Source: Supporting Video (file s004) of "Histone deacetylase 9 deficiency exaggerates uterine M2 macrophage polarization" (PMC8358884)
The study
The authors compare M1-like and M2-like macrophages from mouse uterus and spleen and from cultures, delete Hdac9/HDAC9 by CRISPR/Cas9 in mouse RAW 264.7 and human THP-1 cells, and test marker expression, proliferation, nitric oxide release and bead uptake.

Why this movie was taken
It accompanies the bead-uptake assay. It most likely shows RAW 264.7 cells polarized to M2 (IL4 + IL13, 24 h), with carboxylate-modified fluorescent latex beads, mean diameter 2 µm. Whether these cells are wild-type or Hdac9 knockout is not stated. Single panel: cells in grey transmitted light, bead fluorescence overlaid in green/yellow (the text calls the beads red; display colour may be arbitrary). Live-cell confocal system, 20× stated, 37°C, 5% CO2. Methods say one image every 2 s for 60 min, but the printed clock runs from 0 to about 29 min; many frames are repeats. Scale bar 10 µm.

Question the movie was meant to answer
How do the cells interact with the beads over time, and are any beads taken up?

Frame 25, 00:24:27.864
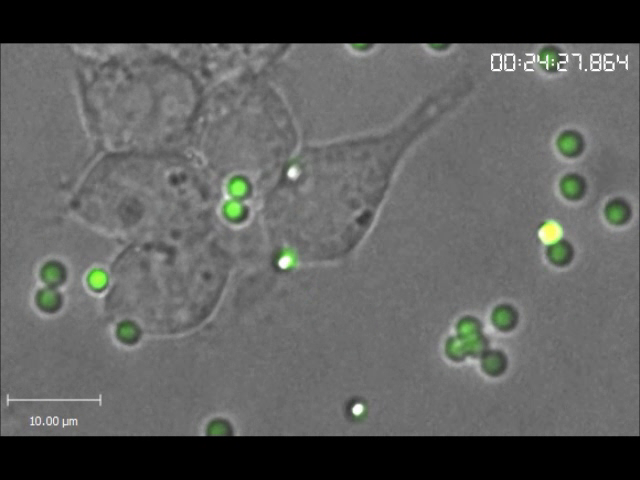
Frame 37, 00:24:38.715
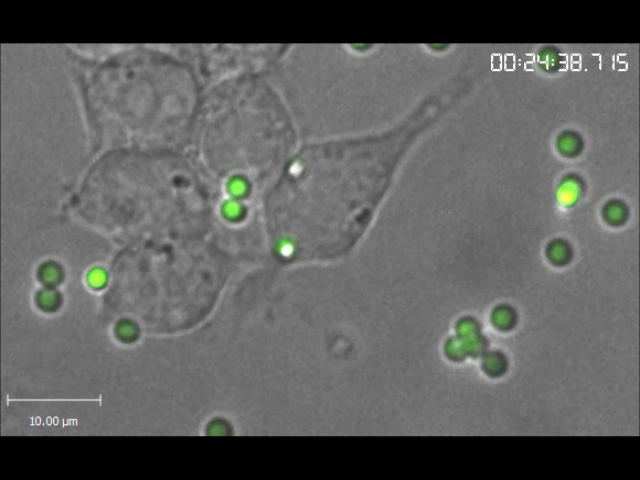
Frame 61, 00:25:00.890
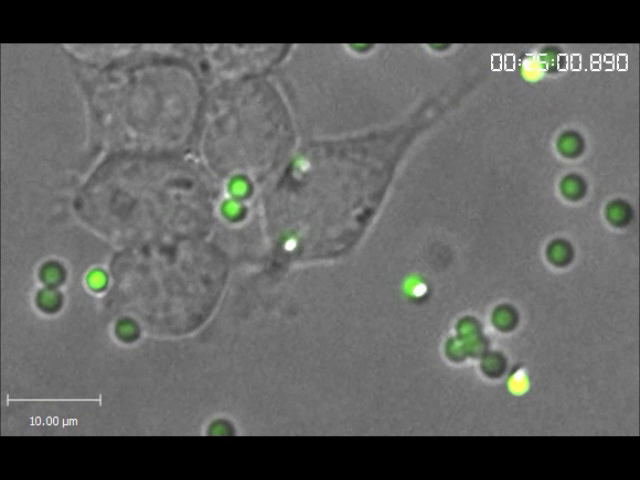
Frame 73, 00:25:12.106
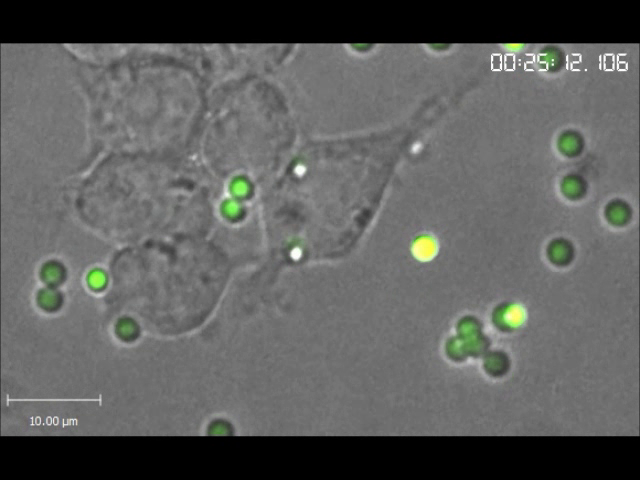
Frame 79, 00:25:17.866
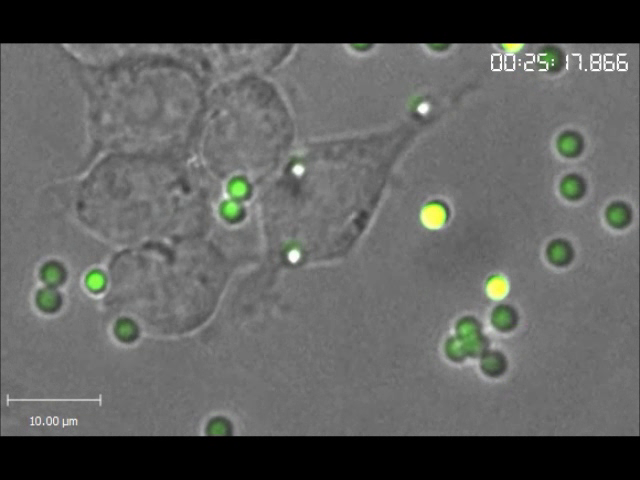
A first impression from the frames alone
A bead leaves the margin, goes over the cell body, fades and is then held more firmly: best candidate for a caught uptake. Seen: a suspended bead arrives at the lower margin by 24:27 and rocks there for about a minute. It then moves about 3 µm over the cell body as its fluorescence fades, while a pale bead-sized outline continues the same track. Weak fluorescence returns by 26:46-27:25. By eye on the contact sheets, the bead later slips back about 1-1.5 µm toward the margin (about 26:35 to 27:58), although loose beads do not generally move that way. Known: phagocytosis runs from binding through wrapping to inward transport, and a 2 µm particle can be engulfed in minutes. Inference: the change from rocking to a tight hold could mark membrane wrapping, or more receptor bonds with the bead riding on the upper surface. No cup is seen.

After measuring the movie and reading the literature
Bead moves over macrophage; engulfment not shown
One plastic bead lands on a macrophage's edge, moves about 3.5 micrometres inward, fades and later slips back about 2 micrometres, but beads floating free of any cell fade the same way when out of focus, so this movie cannot show whether it was swallowed.

The test that matters cannot be run: nothing in this movie labels beads outside the cell or shows depth. Whether the bead was swallowed is therefore untested, and everything below concerns one bead on one cell.

What is seen is largely what the first reader described. A floating bead reaches the lower edge of the right-hand macrophage at 24:27, rocks there for about a minute, and moves 3.5 µm over the cell body. Its green signal falls from about 15,000 to under 50 units while a pale bead-sized outline continues. White core and some green return. The bead then slips back 2.0 µm toward the edge; the second bead moved 0.7 µm that way and a dark granule 0.9 µm the other way. One 5.5 s step, with a 1.6 µm jump and sharp dimming, makes continuous identity an inference.

The claimed firmer hold does not appear at the transition: mean-square step 0.33 µm² before, 0.28 after, p 0.75. The last minute is quieter (0.058, p 0.039), which counts against my reading. The second bead quietens as much (0.199 to 0.033, p 0.19), so it may not be specific.

The fading needs no entry. All six clean low-green sightings of beads away from cells show the same white core or pale outline. Glass beads stay within 3-12%, and the second bead did not fade at that time, so general focus drift is unlikely. I infer that the bead left the focal plane, probably upward over the thick cell body.

Two supports are weaker than they first looked. The link between sideways steps and brightness (rho -0.74) only just exceeds stationary test spots (down to -0.71) and is absent in the second bead and in the early rocking. After frame 211 both beads dim together (rho 0.76), so part of that change is shared.

The source paper already uses this bead. Figure 7B arrows it as phagocytosis. Its last panel, 30:54, lies beyond this file; the arrowed bead is bright again near the left border, but identity is unverifiable and the second bead is there too. Methods mention no outside-bead label. No supplement shows this assay.

Surface transport of edge-bound beads is known in fibroblasts, and 57 of 183 latex beads stayed external on untreated macrophage-like cells. I put outside carriage at about 60% and uptake at 28%. Nothing new remains beyond a caution about one figure panel.

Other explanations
1. Uptake completed or under way (authors' reading). About 28%. For: net inward movement, 2 µm bead, minutes-long timing, quieter last minute (p 0.039). Against: no cup or vacuole rim seen; no tightening at the transition; slip-back. An engulfed bead could also move in depth and laterally, so none of this excludes it.
2. Different object after frame 115 (bead lost; a granule or another bead followed). About 8%. For: 1.6 µm jump with dimming in one frame. Against: no pale object there in frames 7-19; later regains a bead-like white core and green.
3. Bleaching, quenching or acidification. About 4%. Against: green partly returns, the transmitted-light core fades too, and glass beads do not fade.

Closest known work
Nearest: PMC8358884 (source, opened): same event, called phagocytosis; differs only in that no inside/outside evidence is given for the bead.
PMC5299216 (opened): poly-lysine beads bound at a fibroblast's edge are carried on the surface toward the nucleus with actin flow, 46.6±23.3 nm/s, some above 100 nm/s. Our bead: about 80 nm/s over frames 79-139 including rocking, about 30 nm/s net over frames 43-163. Same: edge binding then inward travel. Differs: cell type, coating, optical trap; actin untested here.
PMC2527561 (opened): unopsonized latex beads on human macrophage-like cells, 57 of 183 cell-associated beads still external in untreated controls; cytochalasin D blocks entry, not binding. Same: bound beads need a label to be told from eaten ones. Differs: fixed endpoint.
PMC11596049 (opened): 2 µm IgG-coated beads engulfed within minutes, filmed every 5 s; non-coated 4.5 µm beads alone were not. Differs: opsonized, micropipette.
PMC3994969, PMC2703801: search results only, not opened.
Left as new: nothing in biology; only the caution that Fig 7B's example bead is not shown to be inside.

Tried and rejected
First automatic track locked onto the margin in frames 43-61; positions were re-seeded by eye and refined. Two off-cell bead detectors were too permissive (922 and 181 hits including clock text and texture), so only sightings confirmed by eye in the gallery are counted. Opposite brightness of the two beads: tested and withdrawn. Stage drift removed with glass beads; the x-brightness coupling survives that but not as strong evidence, because the fixed-spot null is broad. Dim-spot noise rejected as the source of the continued rocking.

